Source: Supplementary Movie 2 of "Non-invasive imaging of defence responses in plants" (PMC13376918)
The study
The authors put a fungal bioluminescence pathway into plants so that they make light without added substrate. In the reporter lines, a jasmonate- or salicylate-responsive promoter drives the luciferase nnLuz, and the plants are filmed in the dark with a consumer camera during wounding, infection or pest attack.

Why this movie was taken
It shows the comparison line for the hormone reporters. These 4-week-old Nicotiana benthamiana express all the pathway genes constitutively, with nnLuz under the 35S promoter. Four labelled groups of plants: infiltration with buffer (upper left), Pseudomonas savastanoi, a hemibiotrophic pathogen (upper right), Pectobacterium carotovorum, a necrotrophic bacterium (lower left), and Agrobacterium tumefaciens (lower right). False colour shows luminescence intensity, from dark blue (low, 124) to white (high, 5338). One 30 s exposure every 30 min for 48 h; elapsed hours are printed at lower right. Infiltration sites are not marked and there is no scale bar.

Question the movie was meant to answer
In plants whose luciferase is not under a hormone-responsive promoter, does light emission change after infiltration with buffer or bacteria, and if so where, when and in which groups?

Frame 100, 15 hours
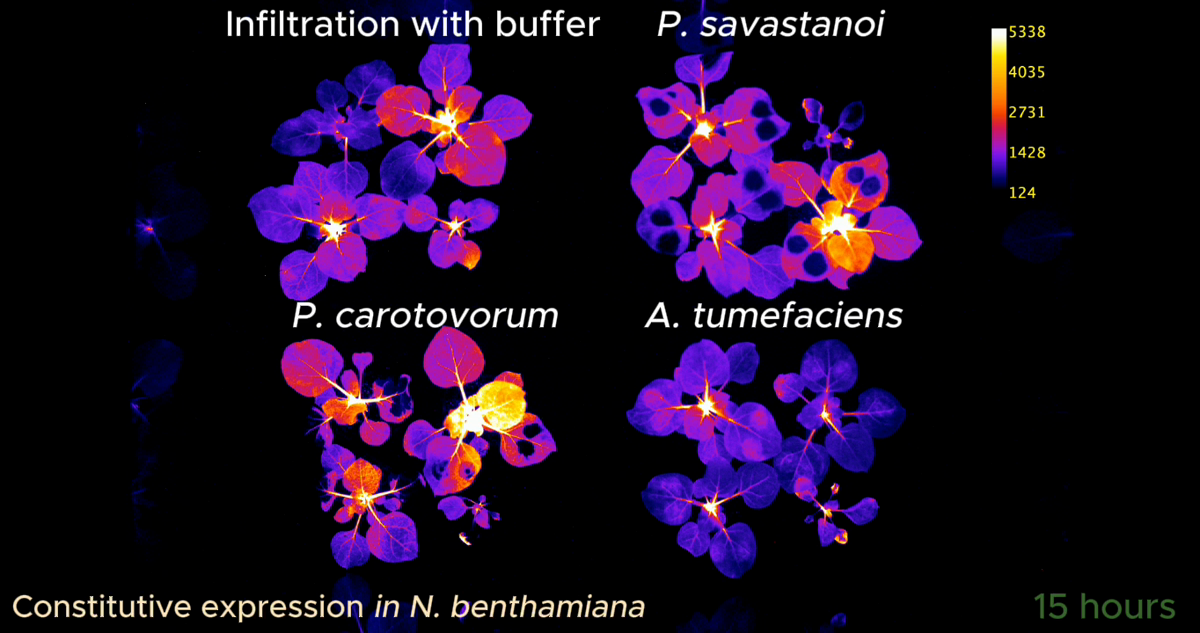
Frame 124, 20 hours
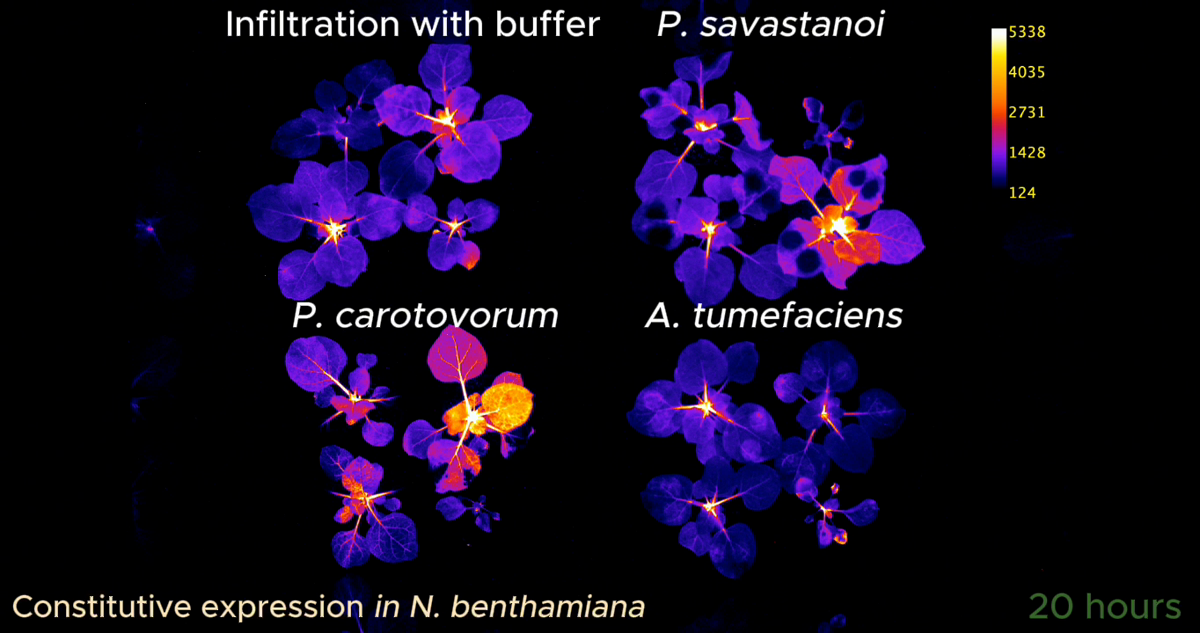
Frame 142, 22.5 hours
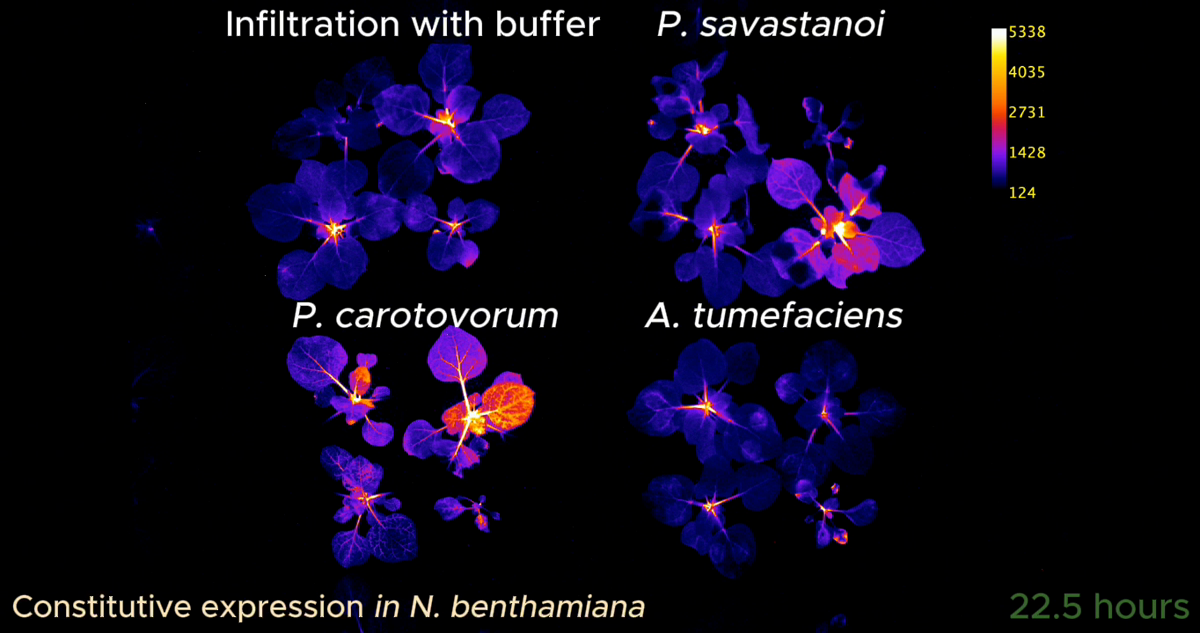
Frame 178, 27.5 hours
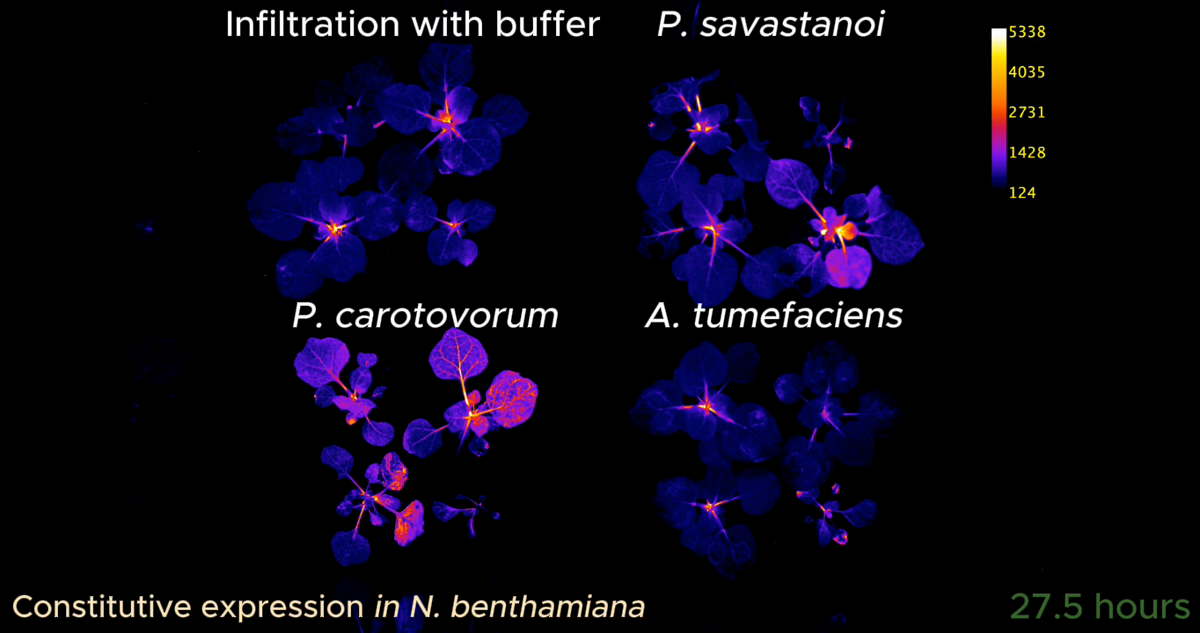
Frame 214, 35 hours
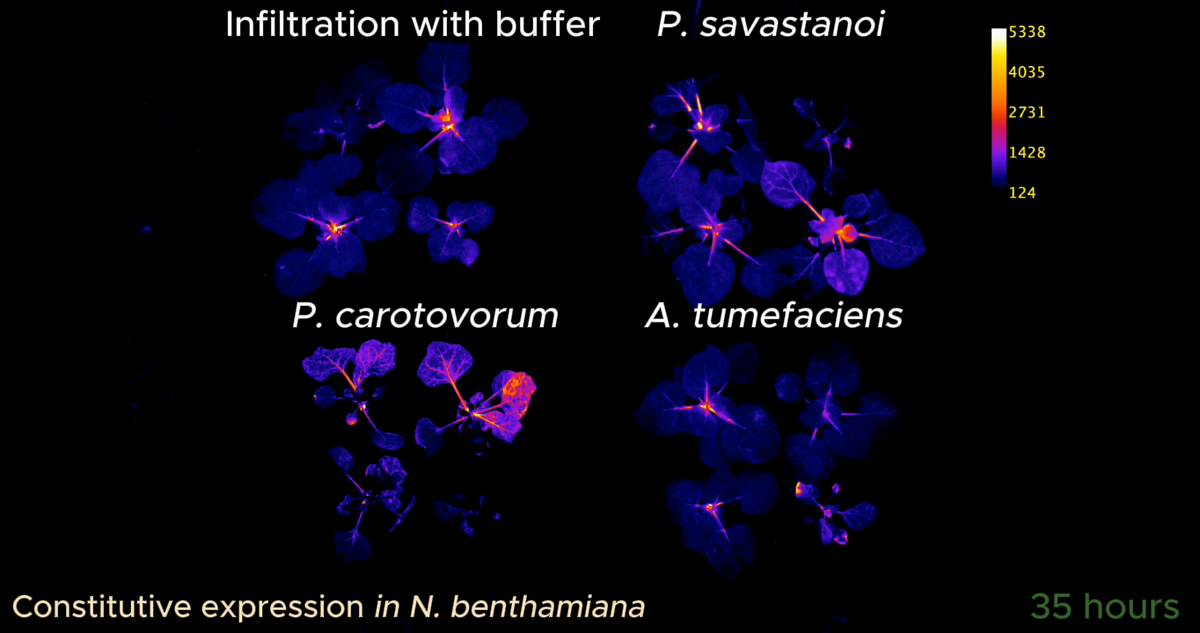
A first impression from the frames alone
Brief flares appear one leaf after another, and several end in collapse of the same tissue. Seen: a young leaf of the upper-left plant peaks around frames 142-150. In the lower-left plant one blade flares at about frame 158, a second at about frames 166-178, and a small patch at about frame 198. The lower-left blades then shrivel by about frame 190, and the patch is dark by frame 213. All this happens while buffer plants sit near their minimum. The tissue therefore still held working luciferase and lacked mainly substrate or a permissive state. Inference: a front (bacteria, water loss, wall fragments or another damage signal) may reach leaves in turn and trigger either a burst of phenylpropanoid synthesis or release of stored caffeoyl compounds just before cells fail. If so, autoluminescence would mark imminent tissue death under a constitutive promoter. Folding concentrates some light, but the first flaring blade of the lower-left plant brightens before it shrinks much.

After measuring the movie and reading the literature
Some infected leaves brighten again before they collapse
In one film of always-glowing Nicotiana benthamiana infected with a soft-rot bacterium, some fading leaves or patches (5 of 7 regions measured) became brighter for a few hours, and at least two did so while still flat, whereas buffer-treated plants kept fading; the cause was not tested.

No test of cause can be made from these films: substrate, luciferase, membrane integrity and leaf transmission were not measured, and no second 35S infection movie exists. What follows is mainly an observation.

The control line carries luciferase under 35S, so changes in glow should reflect pathway chemistry, enzyme amount or optics. Of seven P. carotovorum regions that I measured, chosen by eye, five brightened while buffer plants faded, three of them by at least 1.5-fold; two did not flare. In two blades of one plant the rise came before any folding. In the clearest, segmented light went from 1031k to 2005k between 24.5 and 26 h at constant area (2045 and 2075 px), and a petiole-free window rose 3.4-fold from 23.5 h. The second rose 1.35-fold. Both then changed posture in the same exposure, so 'one leaf after another' holds loosely across the group (22 h, 26 h, 32.5 h) but not between these two. The best blade stayed below its own level at 17-18 h, and one leaf of the same plant faded to nothing without a flare. A flare is therefore neither an all-time peak nor a required step before death.

Between 23 and 26 h, 9% of P. carotovorum blocks rose 1.5-fold, against 3% for P. savastanoi and 0% in buffer and Agrobacterium. Smooth rise-then-loss events at 21-36 h numbered 44/607, against 13/758, 0/605 and 1/426. Blocks are not independent plants. In the jasmonate line 27/286 blocks had events against 0/182 in buffer, but only 5 were smooth; in the salicylate line buffer scored as high. Repetition is weak.

My preferred reading, unproved, is that a systemic damage signal briefly raises pathway output, perhaps caffeic-acid supply, in some leaves before they fail. Altered optics is the main rival, because vein contrast dissolves just before the flare.

The paper credits early wound brightening in this line to phenylpropanoids and describes the systemic infection response only in the jasmonate line. Supplementary Fig. 12 samples 0, 10, 25 and 48 h on a wider scale and shows no flare. The review file says that 35S plants gave no notable response; this fits whole-group light but not these leaves. The nearest opened paper already shows stress-dependent glow in constitutive plants, so this is a new case of a known kind, with one key paper unavailable. Its use is as a caution about late systemic reporter signals.

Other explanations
1. Optical change in wilting or water-soaked tissue, 0.2. For: vein contrast dissolves into a mottle at 23.5-24.5 h just before A brightens. Against: a 1.9x rise in 1.5 h in a flat blade is large. Transmission was not measured.
2. Folding or overlap as the whole cause, 0.1. For: A's area nearly halves at 26.0-26.5 h; most P. savastanoi events (48 of 61) and 22 of 27 in Movie 1 fail the smooth-rise test, as movement would. Against: A and B brighten before folding. The patch, small plant and upper-left leaves were not cleared of movement individually.
3. Shared circadian, dark or camera change, below 0.05 for the 22-33 h flares. It does explain the 10-17 h hump: buffer gives 109/605 events at 8-18 h.
4. 35S activity or luciferase amount, 0.15 (inside the 0.65).
5. A general feature of dying leaves and not of this pathogen: compatible with the above. P. savastanoi has 13 smooth events in 758 blocks.

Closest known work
Nearest opened: PMC10363767 (passages). Constitutive autoluminescent plants brighten with UV and cold, dim with drought, tied to caffeic acid synthesis; it cites earlier work that injury, MeJA and ethylene raise light. Same: constitutive autoluminescence follows stress metabolism. Left as new: a rebound of a few hours in single non-infiltrated leaves of infected plants, before posture loss in two blades.
PMC13376918 (source, opened): wound-site brightening in 35S, systemic response in the JA line; not this.
PMC4705309 (passages): Dickeya in N. benthamiana, phenolics rise in non-infiltrated areas of infiltrated leaves over days; no autoluminescence, slower.
PMC7164954 (passages): light falls with senescence of detached flowers. PMC10927554: no match for the search words.
Not opened: PMC535552, PMC6002245 (ultraweak emission, listing only). PMC7610436 is not in the collection: an unchecked gap that lowers confidence in novelty.

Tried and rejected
Folding as sole cause: rejected for blades A and B only. Flare as a necessary step before death: rejected by the lower-left leaf, which faded to nothing with none. 8-18 h events as evidence: rejected, buffer 109/605. Exclusivity to P. carotovorum: rejected, P. savastanoi 61/758, 13 smooth. Front travelling within a blade: not established; thirds of blade A rise 2.2x, 2.0x and 1.8x from 24.5 to 26 h, base only slightly ahead. Replication by count in Movie 3: failed; in Movie 1 mostly non-smooth. Upper-left apex jump at 33 h: probably movement. Saturation: blade A stayed far below the 5200 test level. The earlier submission misquoted blade A's thresholded area at 23.5-24 h; the correct values are 1564 px (23 h), 1692 (24 h), 2285 (25 h), 2262 (26 h), a threshold effect, so the constant-area claim now rests on the segmented values from 24.5 h.

